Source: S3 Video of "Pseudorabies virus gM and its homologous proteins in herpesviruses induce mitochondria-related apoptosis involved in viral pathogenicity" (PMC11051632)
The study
The authors use PRV, a herpesvirus of pigs, as a model to study the relationship between herpesvirus infection and host cell death. They express single viral proteins in cultured cells and follow what happens to the cells. gM is a late viral envelope glycoprotein with eight transmembrane domains, encoded by the gene UL10.

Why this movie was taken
Similar live imaging was done in HeLa cells, and this movie looks at another cell type, human glioma Ln229 cells. The cells were transfected with a plasmid expressing GFP-gM; no virus is present. Green is GFP-gM; grey appears to be a transmitted-light image of the cells. Single panel, real-time confocal microscope, 63× oil objective, scale bar 50 µm. The printed clock appears to read days:hours:minutes:seconds, from about 24.9 h to 48.9 h, which over 289 frames means about 5 min per frame. The caption says 36 h of filming and the text says 72 h, so the exact period covered is unsure.

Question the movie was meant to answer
Where is GFP-gM in Ln229 cells, does its distribution change over time, and what happens to the cells that express it?

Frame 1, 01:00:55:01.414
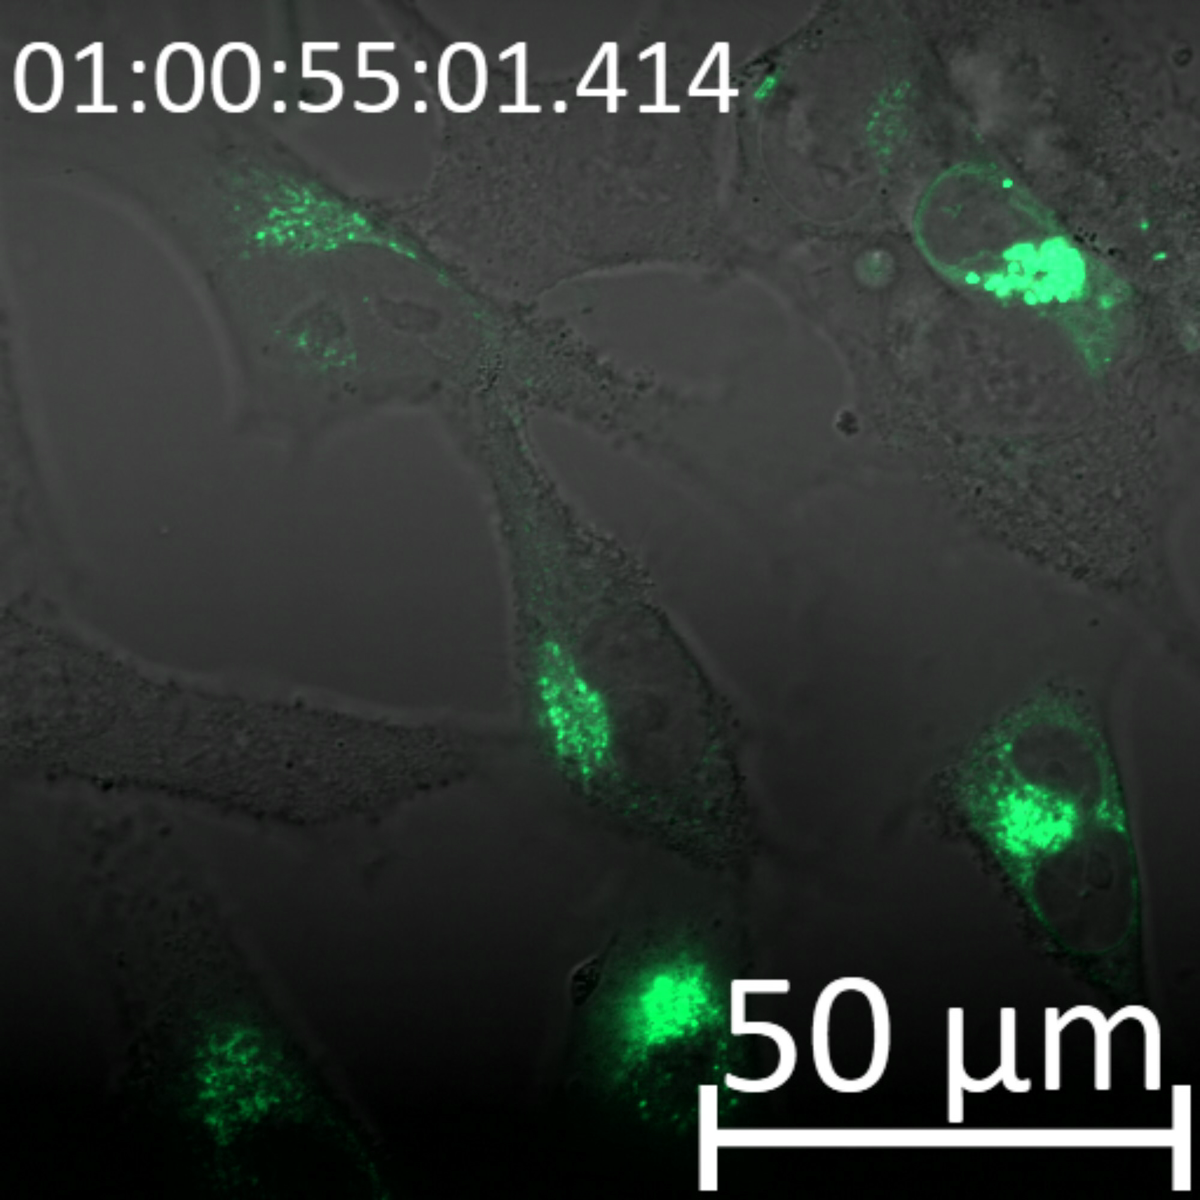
These human glioma cells are making a single herpesvirus membrane protein, so whatever happens to them can be followed without viral replication. GFP-gM, with its eight transmembrane segments, must be inserted into the endoplasmic reticulum (ER), which is continuous with the nuclear envelope, and then be carried onward in vesicles. In other work, herpesvirus gM collects at the Golgi and trans-Golgi network, where new virions acquire their envelope. The movie asks whether gM stays there as it accumulates, and whether its host cells survive.

At about 25 h on the clock, most expressing cells hold GFP-gM in a granular cluster beside the nucleus, with scattered puncta around it, which fits Golgi and endosomal membranes, though no organelle marker confirms this. Expression varies widely, as expected from uneven plasmid uptake, and cells without detectable signal serve as neighbours for comparison. Two strong expressers, one apparently binucleate, also show GFP-gM rimming their nuclei, so some protein probably still occupies the ER and nuclear envelope. One of them has packed it into large, rounded bodies, perhaps swollen or clustered vesicles, or aggregates from overload; saturated signal hides their structure. The expressing cells whose outlines are clear remain spread and attached, with no obvious blebbing or rupture yet.

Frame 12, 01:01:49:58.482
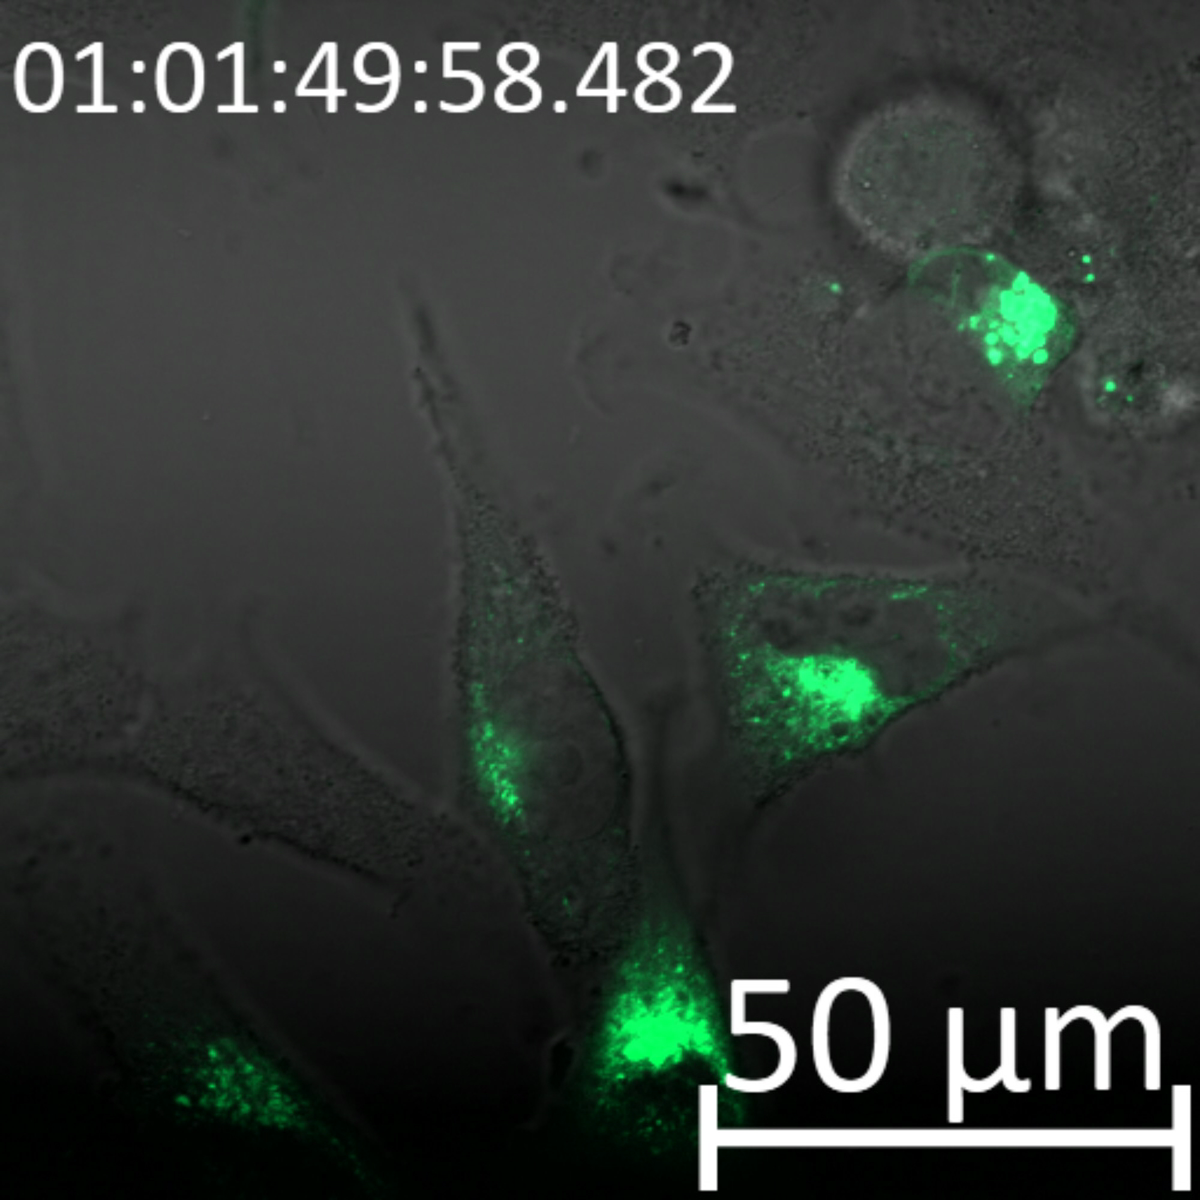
These glioma cells remain motile, and GFP-gM travels with them in its juxtanuclear cluster, so its accumulation has not yet disabled adhesion or the cytoskeleton. The binucleate expresser crawls roughly 25 µm in 55 minutes and reshapes as it goes. Its cluster, first lodged between the nuclei, shifts to one side of them, as expected of Golgi-like membranes that follow the microtubule-organising centre. The weak expressers in the upper group migrate out of view, and the spindle-shaped cell below them is left with a thin tapering process, probably a retracting tail.

One weakly expressing cell, beside the strong expresser with swollen bodies, has probably entered mitosis. It pulls up from about 1:25 and is round by 1:35. On the way its single small cluster gives way to two patches in different parts of the cell (1:30), then to faint, scattered signal. In RPE1 cells, Golgi membranes gather at the two separated centrosomes just before the nuclear envelope breaks down and then fragment (PMC7290758), which fits this order. Early death or a focus shift is less likely but possible; only division would settle it. The strong expresser keeps its large bodies and shows no clear rupture.

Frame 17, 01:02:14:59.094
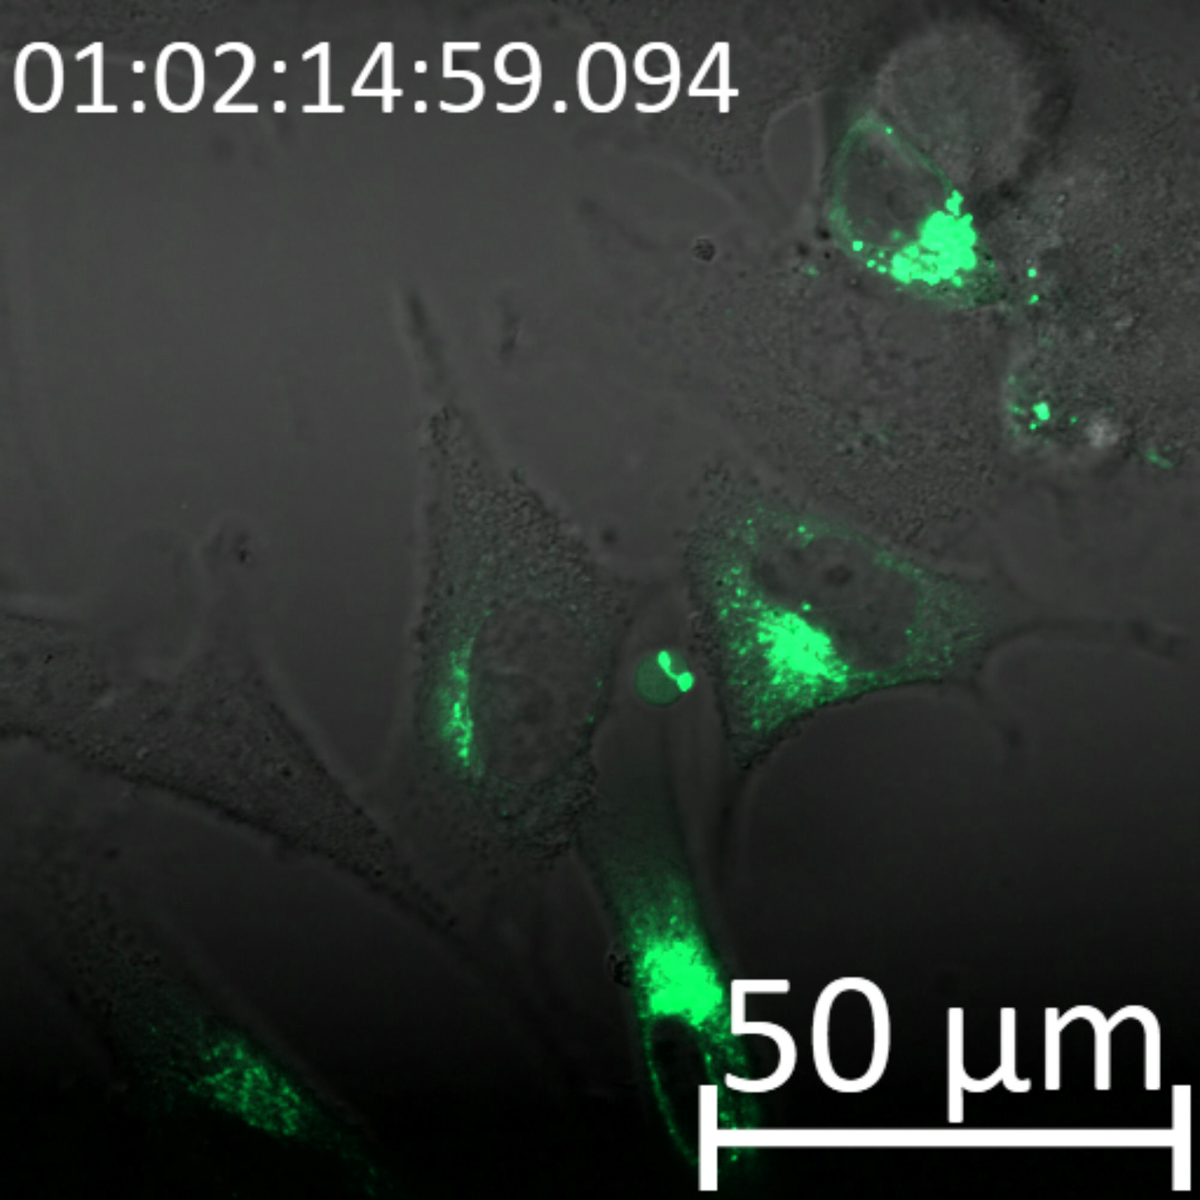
GFP-gM still occupies two membrane pools: the juxtanuclear cluster and, in the strongest expressers, the nuclear envelope. The expresser with swollen bodies migrates about 10 µm toward the rounded cell, and GFP-gM now outlines most of its nucleus while the bodies stay packed at one nuclear pole. The strong expresser at the lower edge also shows a rimmed nucleus beside its cluster. Protein held in the ER would explain both rims, although cell movement through the focal plane may simply have exposed them.

These cells remain motile: the spindle-shaped cell widens as its tapered end draws in, and its cluster lies along one side of the nucleus. The rounded cell stays round for another 25 minutes without a visible furrow, so mitosis remains possible but unproven.

A roughly 6 µm body carrying diffuse GFP-gM and a dense two-lobed inclusion drifts in among the cells. It is probably a fragment shed by a damaged or dying expresser, but none of the cells in view is seen to release it.

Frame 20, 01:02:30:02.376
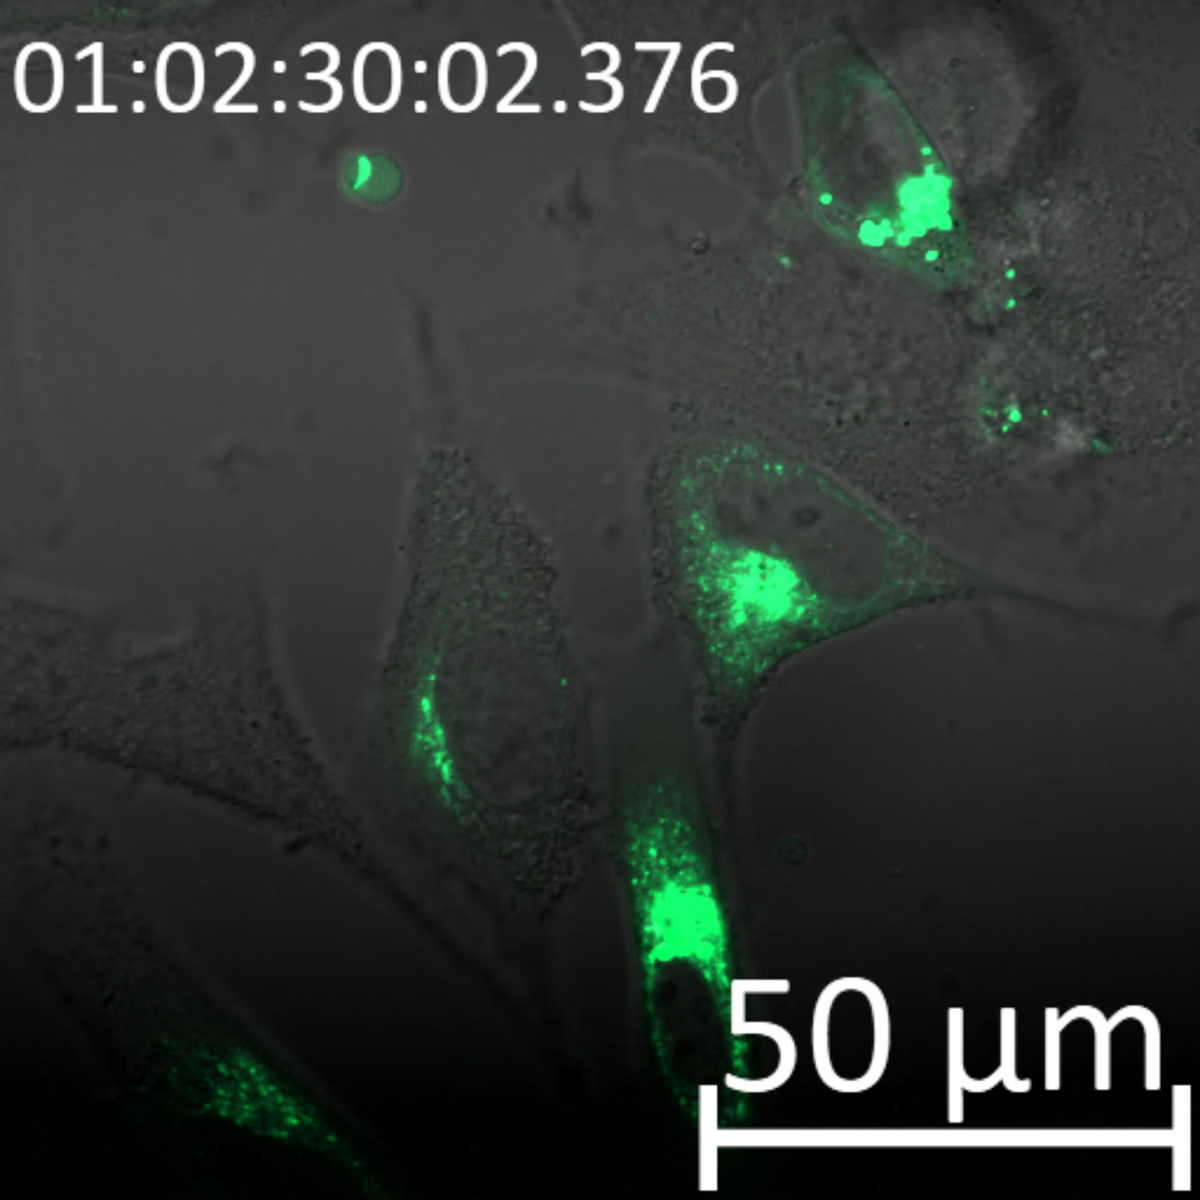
GFP-gM is gathering into fewer, larger bodies in the strongest expressers. In the expresser beside the rounded cell, the granular packing gives way over 15 minutes to one large mass and a few distinct round bodies, while hazy signal spreads through the cytoplasm around the nucleus. Vesicles fusing or clustering at the cell centre could produce this, with the haze probably ER-held protein, although a change of focal plane could contribute. The lower strong expresser's cluster becomes more compact, with rounded lumps at its nuclear edge and separate puncta on the side away from the nucleus, so it may be starting along the same path.

These cells still migrate, in different directions, and none visibly ruptures. The rounded cell has now stayed round for at least 40 minutes without a furrow, still compatible with mitosis.

The free body travels about 60 µm, mostly within the last ten minutes, and its dense inclusion appears as lobes, then a cap, then a crescent. It is therefore unattached, probably tumbling in the medium; its source cell remains unknown.

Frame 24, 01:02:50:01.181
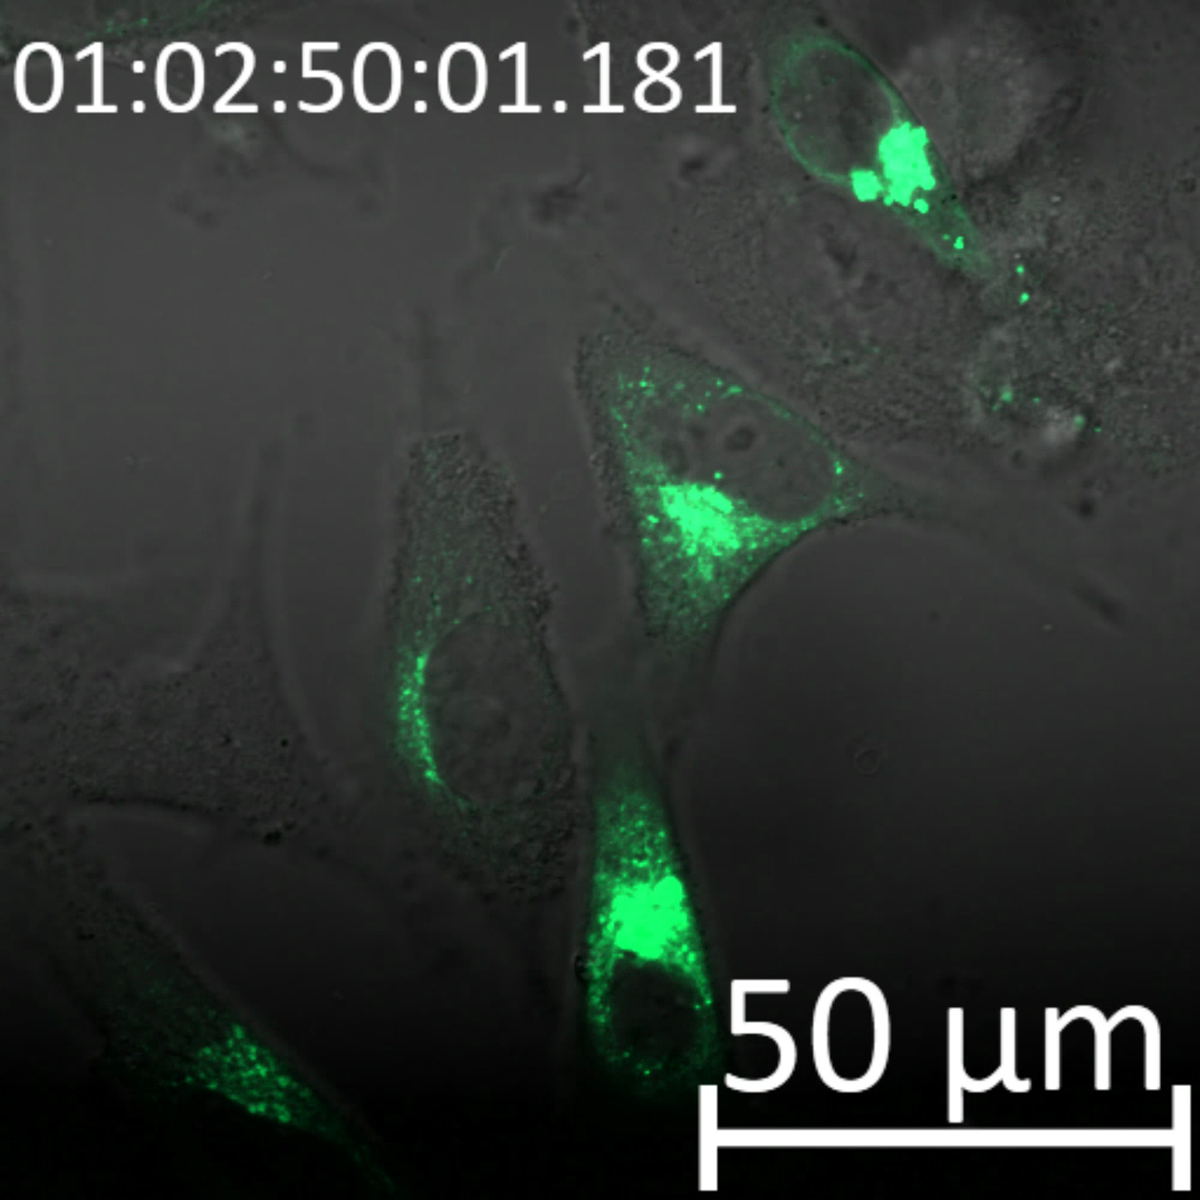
GFP-gM stays split between a dense mass at the cell centre and the nuclear envelope. In the expresser beside the rounded cell, the signal that was hazy around the nucleus now traces an almost continuous nuclear rim. That supports ER-held protein, although the nucleus may simply sit better in focus. The satellite bodies are fewer, perhaps because they joined the main mass, and the cell draws out a narrow tail containing puncta.

The central expresser crawls about 10 µm, thinning its trailing process. Partway through, its cluster sends strands into the cytoplasm, then draws together again, as expected of vesicles or tubules moving along microtubules. The lower expresser's mass becomes more lobed, and its nucleus stays rimmed by signal and puncta. Heavy gM loading therefore has not stopped motility or visibly ruptured these cells.

The rounded cell has now been round for about 75 minutes. Its surface turns uneven, but no furrow is visible yet. About an hour of rounding is ordinary for a dividing cultured cell, so this delay alone does not point to arrest or death; whether it cleaves will decide.

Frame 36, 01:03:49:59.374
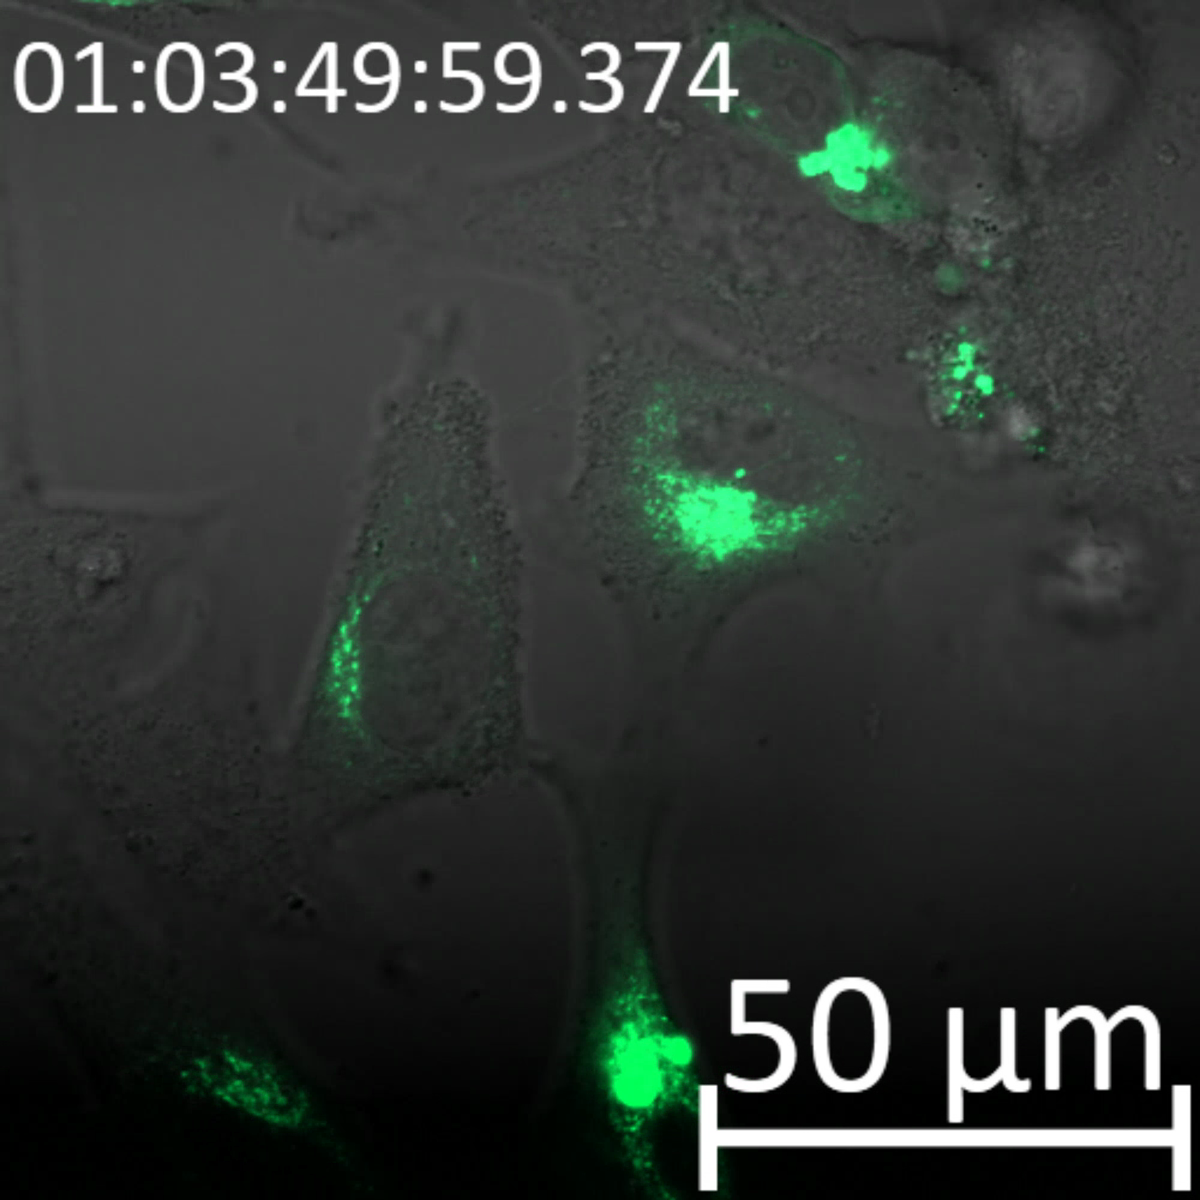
The early rounded cell very probably divides. At 2:55 it separates into two rounded profiles, which heave and lobe irregularly for about 25 minutes. One then flattens and broadens and shows faint gM puncta by 3:50, while the other stays round in a different focal plane. It was round for about 80 minutes beforehand. Apoptotic fragmentation could also give lobes, but a flattening half argues against it.

The strongest expressers keep consolidating GFP-gM into large bodies. In the lower expresser the lumpy mass rounds into a smooth body about 5 µm across with a smaller one attached, following the path the upper expresser took earlier. Fusing or swelling Golgi-derived or endosomal vesicles, or aggregating protein, would look like this; saturation hides which. Meanwhile that cell crawls about 15 µm and draws out a long trailing process. The moderate expressers keep granular clusters that re-gather beside the nucleus, which suggests that coalescence depends on dose.

Just beyond the upper expresser's tail, a debris-like clump gains bright gM bodies within ten minutes, too fast for new synthesis; shed or drifting material, or a focus change, is likelier. A sphere of diffuse GFP about 3 µm across comes into view beside it and stays, perhaps a remnant of a dead expresser.

